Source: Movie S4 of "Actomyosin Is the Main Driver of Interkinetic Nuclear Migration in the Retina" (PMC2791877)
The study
The authors film living zebrafish embryos to follow how nuclei of dividing progenitor cells move within the retinal neuroepithelium, a sheet of elongated cells that run from an apical surface to a basal lamina, and test which parts of the cytoskeleton are involved in these movements.

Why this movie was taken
It is part of the basic description of the microtubule cytoskeleton in untreated (control) cells. Centrin2-GFP (green) labels the centrosomes and H2B-RFP (red) labels the nuclei and chromosomes. Labelling is expected to be mosaic, so unlabelled cells may lie between the labelled ones. Single panel, confocal time-lapse. The embryo is 28 hours post-fertilization at the start; frames are 4 min apart and cover 3 h 48 min, with a clock in minutes printed at top left (0 to 228 min). No scale bar is visible in the first and last frames, and the apical and basal sides are not labelled in them.

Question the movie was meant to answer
Where are the centrosomes in these cells over time, relative to the nuclei and the two ends of the cell, and does this change during the cell cycle?

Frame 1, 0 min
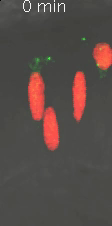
The retinal neuroepithelium is a pseudostratified sheet: each progenitor spans from the apical surface to the basal lamina, and its nucleus shifts along that axis during the cell cycle and divides at the apical side (interkinetic nuclear migration). In such epithelia the interphase centrosome usually sits in the apical process, often as the base of a primary cilium, and organises microtubules running basally. In mitosis, duplicated centrosomes become the spindle poles. The movie asks whether centrosomes stay apical while nuclei travel, or move with them.

Three H2B-RFP nuclei are smooth, elongated along the presumed apicobasal axis and staggered in depth, as expected of interphase cells packed side by side. Compact Centrin2-GFP spots lie beyond the same end of these nuclei, one of them well separated from the nearest nucleus, so that end is probably apical and those centrosomes are not held against the nuclear envelope. Which spot belongs to which cell is uncertain, and the hazier centrin signal above one nucleus may be a non-centrosomal pool.

The fourth nucleus is rounder and closest to the presumed apical surface, with two small centrin spots over or beside it. It may be a cell nearing mitosis with separated centrosomes, but its chromatin is not visibly condensed into a plate, so later frames must decide.

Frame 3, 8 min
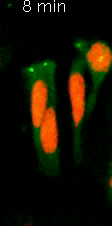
The round cell is probably entering mitosis at the apical surface. Its two Centrin2-GFP spots, on opposite sides of the nucleus at 0 and 4 min, now lie close together over the middle of the chromatin, and the H2B-RFP outline has become rounder and rougher. Separated centrosomes swinging around condensing chromatin, with the pole axis turning toward the viewer, would explain this, although no metaphase plate is visible. The cell still has a thin basal process.

Diffuse cytoplasmic centrin now outlines the cells, because the grey veil of the first frame has gone. The earlier haze is therefore best read as soluble centrin in the apical cytoplasm. The two neighbouring cells each appear to hold one centrosome at their blunt apical ends, ahead of nuclei at different depths. The leftmost centrosome and nucleus shift basally together by a similar amount, so this is probably tissue or cell drift rather than nuclear migration.

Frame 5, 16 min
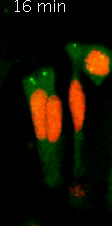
The nucleus of the second cell in the close pair migrates apically while its probable centrosome stays at the apical end. As both centrosomes and the neighbouring nucleus drift basally together, this nucleus moves the other way, roughly halving its distance to its centrosome. So it travels within the cell, though the frames cannot show whether microtubules or actomyosin drive it. The isolated spindle-shaped nucleus instead shifts apically, then further basally, while its centrosome barely moves, leaving a thin apical neck. Nucleus and centrosome are therefore not rigidly linked.

The round cell's centrosomes again flank the compact, ragged chromatin, consistent with the earlier rotation reading and probably with prometaphase; a plate is not clear. Its basal process shrinks to a stub, either because it has become too thin to detect or because it has left the focal plane.

The leftmost centrosome now looks elongated or double, perhaps two centrin bodies. The transient deep chromatin masses cannot be assigned to a cell.

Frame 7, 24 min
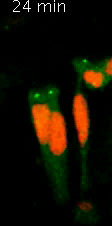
The round cell is confirmed as mitotic: between 16 and 20 min it enters anaphase, so the spindle has pulled its sister chromatids into two compact H2B-RFP masses. They separate along the line set by the two Centrin2-GFP spots at 16 min, and each mass carries its spot on the outer side, as expected of spindle poles. By 24 min the daughters are further apart, with the second leaving the field. Cytoplasm still links them, so completed cytokinesis cannot be judged. The division axis is oblique, about 40-45 degrees to the nearly flat apical membrane above the cell, and seems to flatten by 24 min, though the cut-off daughter makes that angle uncertain. The remaining daughter's centrosome lies on the basal side of its chromatin and has not yet regained an apical position.

The interphase centrosomes stay apical. The isolated nucleus simply drifts with its centrosome. The leftmost nucleus becomes shorter and broader as its basal end lags behind the drift, possibly an early step toward its own division.

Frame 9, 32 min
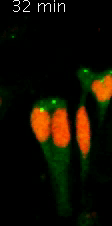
Both nuclei of the close pair migrate apically against the tissue drift and close on their centrosomes. The second cell shows it best: its centrosome stays just under the apical membrane and moves only with the drift, while its nucleus comes to about a third of its former distance. In the left cell both partners move. Its nucleus, now shorter and rounder, advances apically, but between 28 and 32 min its centrosome also moves basally beyond the drift, onto the nuclear edge, so each covers roughly half of the remaining gap. This would fit late G2 or prophase, when centrosomes often engage the nuclear envelope, though no condensation or centrosome separation is clear. The isolated cell's nucleus hardly changes distance from its centrosome, so apical migration is cell-specific, probably tied to cycle stage.

The daughter chromatin masses now lie against each other, broader, as expected when nuclei re-form. By 28 min one centrin spot sits in the apical notch between them and another near the apical surface, suggesting rapid post-mitotic return, although ownership is uncertain. A basal process is visible again beneath them.

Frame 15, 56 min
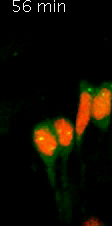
Both cells of the close pair are preparing for mitosis, which supports the earlier late G2/prophase reading. Their centrosomes leave the apical end for the nuclear surface, the left cell first, then separate. By 44 min the left cell probably has two Centrin2-GFP spots, and by 48-52 min they flank its nucleus; the right cell's spots do the same by about 52 min. Both nuclei shorten and round up, and the cell bodies narrow sharply into basal processes. In other cells, kinesin-5 drives such separation [PMC7262599], and dynein recruited to the nuclear pores in G2 holds centrosomes against the nucleus [PMC2850381]. No metaphase plate is visible, so the spindle is not yet proven.

The isolated cell's nucleus approaches its centrosome in two phases. From 36 to 44 min the gap shrinks by about a quarter as the centrosome drifts basally past a nearly stationary nucleus; from 44 to 52 min the nucleus itself moves quickly apically and closes most of the rest. Its centrosome stays at the apical tip throughout, so the nucleus travels to the centrosome, though the driving force remains unseen.

The recently divided chromatin becomes a smooth, rounded nuclear profile, consistent with interphase re-entry, still near the apical surface; one daughter may overlap or lie outside the field.

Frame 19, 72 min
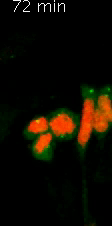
The close pair is now in mitosis, with the centrosomes working as spindle poles. In the left cell the Centrin2-GFP spots swing around the condensed chromatin, and the spindle pulls the sister chromatids apart between 68 and 72 min. Each H2B-RFP mass carries a spot on its outer side, and the separation is strongly tilted along the apicobasal axis, steeper than in the first division. In the right cell the spots turn from lateral to apical and basal positions. By 68 min the chromatin forms a broad bar between them, probably a metaphase plate; its rounder profile at 72 min may mean the spindle has tilted.

Both basal processes fade as the cells round. A swelling beneath them moves apically and disappears, perhaps cytoplasm drawn into a cell body, though a thin process could persist undetected.

The isolated cell's nucleus stays beside its apical centrosome. It slips back only slightly at 68-72 min, by about a fifth of the distance it had gained, while its basal end extends. So it waits near the apical surface without entering mitosis, and reaching its centrosome did not lead straight to division. Beside it, the earlier-divided profile resolves into two lobes, supporting overlapping daughter nuclei.

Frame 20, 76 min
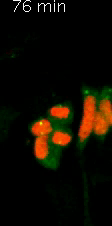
The right cell of the close pair enters anaphase, confirming its mitotic spindle. Between 72 and 76 min its single chromatin mass becomes two parallel H2B-RFP bars, separating along the apicobasal line already set by its centrin spots. Each bar carries a spot on its outer side, so the centrosomes stay at the spindle poles. Such a clear in-plane separation suggests that the rounder chromatin at 72 min was early anaphase rather than a plate tilted toward the viewer. Cytoplasm still joins the halves, so cytokinesis cannot be judged.

In the left cell, dividing minutes earlier, the apical daughter's chromatin broadens and rounds, probably as its nucleus re-forms, with its centrosome still on the apical side. The basal daughter's chromatin elongates along the apicobasal axis. Its outer spot is no longer evident, while a faint one appears between the daughters; this may be its centrosome returning apically, but ownership is uncertain.

The isolated cell keeps its centrosome apical, just ahead of its long nucleus.

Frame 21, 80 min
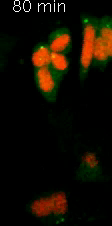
The right cell of the close pair moves from anaphase into telophase, and its daughter nuclei are probably re-forming. Its straight H2B-RFP bars become rounded, tilted ovals that lie closer together, as after spindle elongation ends. The basal daughter's outer Centrin2-GFP spot is no longer evident, while a spot appears at its apical corner. This could be its centrosome moving apically or being carried by chromatin rotation, and ownership is uncertain beside the neighbouring cell. Cytokinesis still cannot be judged.

In the left cell, the apical daughter's centrosome now sits at the apical edge of a rounded nucleus. The fainter spot, previously between the sisters, overlies that nucleus, consistent with the basal daughter's centrosome continuing apically.

All these cells shift together, with the isolated nucleus keeping its distance from its apical centrosome, so this is field repositioning, not nuclear migration. The shift exposes deep, dim nuclei with centrin spots on the far side of one group; their tissue identity and polarity are unclear.

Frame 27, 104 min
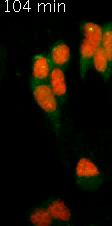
The four new daughters settle into interphase, and the two basal ones send their nuclei basally while their probable centrosomes stay apical. Each basal nucleus gains distance from its apical sister beyond the shared drift. In the right cell's basal daughter, the Centrin2-GFP spot sits on the nucleus until about 92 min, then a spot appears near the apical side by 100 min as the nucleus descends, opening a gap. The left basal daughter's presumed spot remains over its sister's nucleus. Ownership is inferred, but this supports the earlier apical-return reading. The apical daughters keep their centrosomes at or near the nucleus's apical side.

The chromatin is now smooth and expanded, consistent with re-formed nuclei. A tapered basal process reappears below the left pair, either regrown or refilled from a strand too thin to detect.

The isolated cell's nucleus edges apically against the drift until, by 88 min, its apical end passes its centrosome, which then lies over or beside it. Only from 100 min does it shorten, as its basal end rises. This may be preparation for mitosis, although its lobed outline at 104 min could include a second nucleus.

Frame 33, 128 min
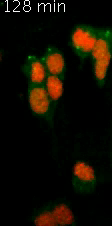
The isolated cell is now probably in prometaphase or metaphase, so its earlier apical approach was preparation for division. At 108 min centrin spots lie in and beside a notch in its lobed nucleus. By 116 min the nucleus is one smooth oval with spots on opposite sides, so the lobes were probably a single deformed nucleus, perhaps indented by an attached centrosome. From 124 min the H2B-RFP chromatin is brighter and ragged, then forms an irregular bar, with one distinct centrin spot basally and a fainter candidate opposite. As the cell rounds, its basal process thins almost beyond detection.

The four recent daughters stay in interphase. Their Centrin2-GFP spots gather at the apical ends, none beside the basal nuclei, which supports the apical-return reading although ownership remains inferred. The apical nuclei now also slip basally from these spots, while the basal nuclei gain no further distance from their sisters. The earlier-divided neighbours likewise leave their centrosomes apical as their nuclei sit deeper.

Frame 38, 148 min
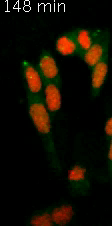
The isolated cell completes its metaphase-to-anaphase transition, confirming the earlier mitotic reading. Its spindle turns first. The line between the Centrin2-GFP spots is steep at 132 min, about 70 degrees to the apical surface, then tilts steadily to about 45 degrees at 136 and 30 at 140, and the chromatin bar turns with it before looking round at 144. By 148 min the sister chromatids form two H2B-RFP masses about 20 degrees from the apical surface, so a spindle that began close to apicobasal ends nearly planar. The left mass carries a faint spot near its outer side, the right mass an even fainter candidate, and cytoplasm still joins the halves. Cortical dynein commonly turns spindles this way, but it is not visible here.

Among the four interphase daughters, the left basal nucleus travels basally beyond the drift, lengthening and pulling away from its sister, while the bright centrosome at that cell pair's apical end stays put. The basal process below becomes longer or easier to detect. The right apical nucleus instead ends with centrin spots against it, so its earlier basal slip was not sustained. The earlier-divided neighbours now show two distinct, staggered nuclei below apical spots.

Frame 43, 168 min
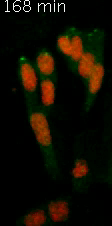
The isolated cell's daughters leave mitosis and rebuild interphase polarity. Between 148 and 152 min their H2B-RFP masses swing back together, then form two smooth, dimmer nuclei side by side as the chromatin probably decondenses. Their Centrin2-GFP spots, still over or beside the nuclei at 152 min, gather around the apical notch from 156 min, with one candidate closer to the apical surface by 168 min. This repeats the rapid apical return inferred after earlier divisions, although ownership remains uncertain. Tapering cytoplasm reappears basally, but cytokinesis cannot be judged.

In the close pair, the left basal nucleus keeps moving basally, widening the gap to its sister and the apical centrosome. A second spot over that sister shifts to its apical edge by 160 min. The right pair's nuclei hardly change spacing.

The upper nucleus of the earlier-divided neighbours sinks basally, away from stationary apical spots, perhaps partly displaced by the newborn nuclei. Centrosomes thus stay apical while nuclei descend at different rates.

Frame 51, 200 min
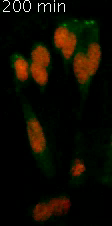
The daughters' nuclei now migrate independently while their centrosomes stay apical. In the left pair, the basal nucleus goes further basally against the apical drift, and its cytoplasm thins to a tapered neck above it. The apical sister shortens and closes on its bright centrosome until about 184 min. That spot is dim at 200 min, perhaps out of focus. The right pair's basal nucleus moves saltatorily towards its sister: near contact at 180 min, apart at 184, then overlapping by 196.

The earlier-divided nuclei exchange order: the deeper one rises quickly by 180 min as its neighbour sinks, without matching shifts in the apical centrin spots. Such opposite movement could reflect crowding or separate forces, and no mitotic condensation is visible. A thin basal strand becomes visible below them, supporting processes too thin to detect reliably.

The newest daughters stagger, and their probable centrosomes join the row along the apical surface. The dark pocket beneath this row from 188 min may be an unlabelled cell.

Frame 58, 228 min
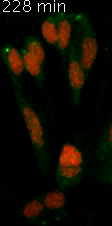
The progenitors end in interphase, with centrosomes kept at the apical ends while nuclei move along the cell axis. In the earlier-divided pair, the nucleus that is already deeper slides further basally, clears its sister by 208 min and stays deeper, yet the Centrin2-GFP row remains apical. One newest daughter nucleus lengthens and lags basally by 220 min, then rises level with its sister by 228. This reversal suggests fluctuating movement, perhaps from crowding by neighbours.

The left pair's deepest nucleus becomes longer and narrower. It draws further from its sister until 212 min, then moves back apically and loses that gain. A thin cytoplasmic strand above it reaches toward the apical centrosome, probably its apical process, although the sister's basal process could overlap. That bright centrosome is distinct again from 204 min, supporting focus loss at 200, and at 220-224 min a second spot is resolved beside it, as expected if both sisters kept apical centrosomes, although two centrioles of one cell would look alike. The overlapping right-pair nuclei have separate centrin spots at their apical tip and shoulder.

The large deep nucleus appears abruptly at 220 min, so it probably entered the imaged volume; its later division line may mark two overlapping nuclei, not mitosis.

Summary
Retinal progenitors keep their centrosomes near the presumed apical surface in interphase while their nuclei move along the cell. At 0 min, several Centrin2-GFP spots lie ahead of nuclei at different depths. From 8 to 32 min, the close pair's second nucleus moves apically and closes most of the gap to its centrosome; in the left cell, nucleus and centrosome approach each other at 28-32 min. Before division, the centrosomes leave the apical end, contact the nuclei and separate (28-52 min). They then flank condensed chromatin as spindle poles. Four cells divide near the apical side, with anaphase at 16-20 min (round cell), 68-72 and 72-76 min (close pair), and 144-148 min (isolated cell). Afterwards the centrin spots gather apically within about 10-25 min, while daughter nuclei re-form and some descend, most clearly the left pair's deep nucleus (104-212 min). In other work, actomyosin, microtubules and passive displacement by neighbours have been implicated in basal nuclear movement [PMC4309187]. No force is visible here, and the basal processes often become too thin to follow.

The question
The movie answers this clearly for overall position, but only partly for individual centrosomes. In interphase, centrosomes sit apically, whether the nucleus is near or far: 32 min shows one separated from its nucleus by a thin neck, and 228 min shows a bright spot far above the deepest nucleus. The cell cycle changes this: centrosomes move onto the nucleus (32 min), flank it (48-56 min), become spindle poles (72-76 min), then probably return apically (80-104 and 152-168 min). None was seen accompanying a nucleus deep into the basal region. Apical polarity is inferred, the basal lamina is unmarked, and ownership is uncertain where spots or sisters overlap.

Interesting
1. Division axes differ. The close pair divides steeply along the apicobasal axis (72-76 min), the round cell obliquely (about 40-45 degrees, 16-20 min), and the isolated cell nearly parallel to the apical surface (148 min), after its spindle turned about 50 degrees from a steep start (132-148 min). I am confident of these angles in this view, less so in three dimensions. Perhaps spindles start at varied angles and only some finish turning, or crowding blocks the turn in the pair. Test with 3D imaging, membrane and apical markers, and fate tracking.

2. The isolated nucleus closes on its centrosome by 52-56 min, yet divides only at 144-148 min. In between it waits near the apical surface, slipping back by about a fifth of its gain at 68-72 min, and its centrosomes separate only at about 108-116 min. The pair's left cell divides about 40 min after nucleus and centrosome meet. Early passive displacement by neighbours, or an active approach before the cell was ready to divide, could explain the wait. The delay is certain, its cause is not. Test with a cell-cycle reporter and ablation of neighbours.

3. Sister nuclei behave differently: the left pair's basal nucleus descends while its sister stays apical (104-212 min), and then moves partly back. This could reflect birth position, unequal process inheritance or diverging fate. The difference is clear, the cause is a guess. Nuclei in developing zebrafish retina are known to make random back-and-forth movements and pauses [PMC4752345]. Test by membrane-labelled lineage tracing across division angles.

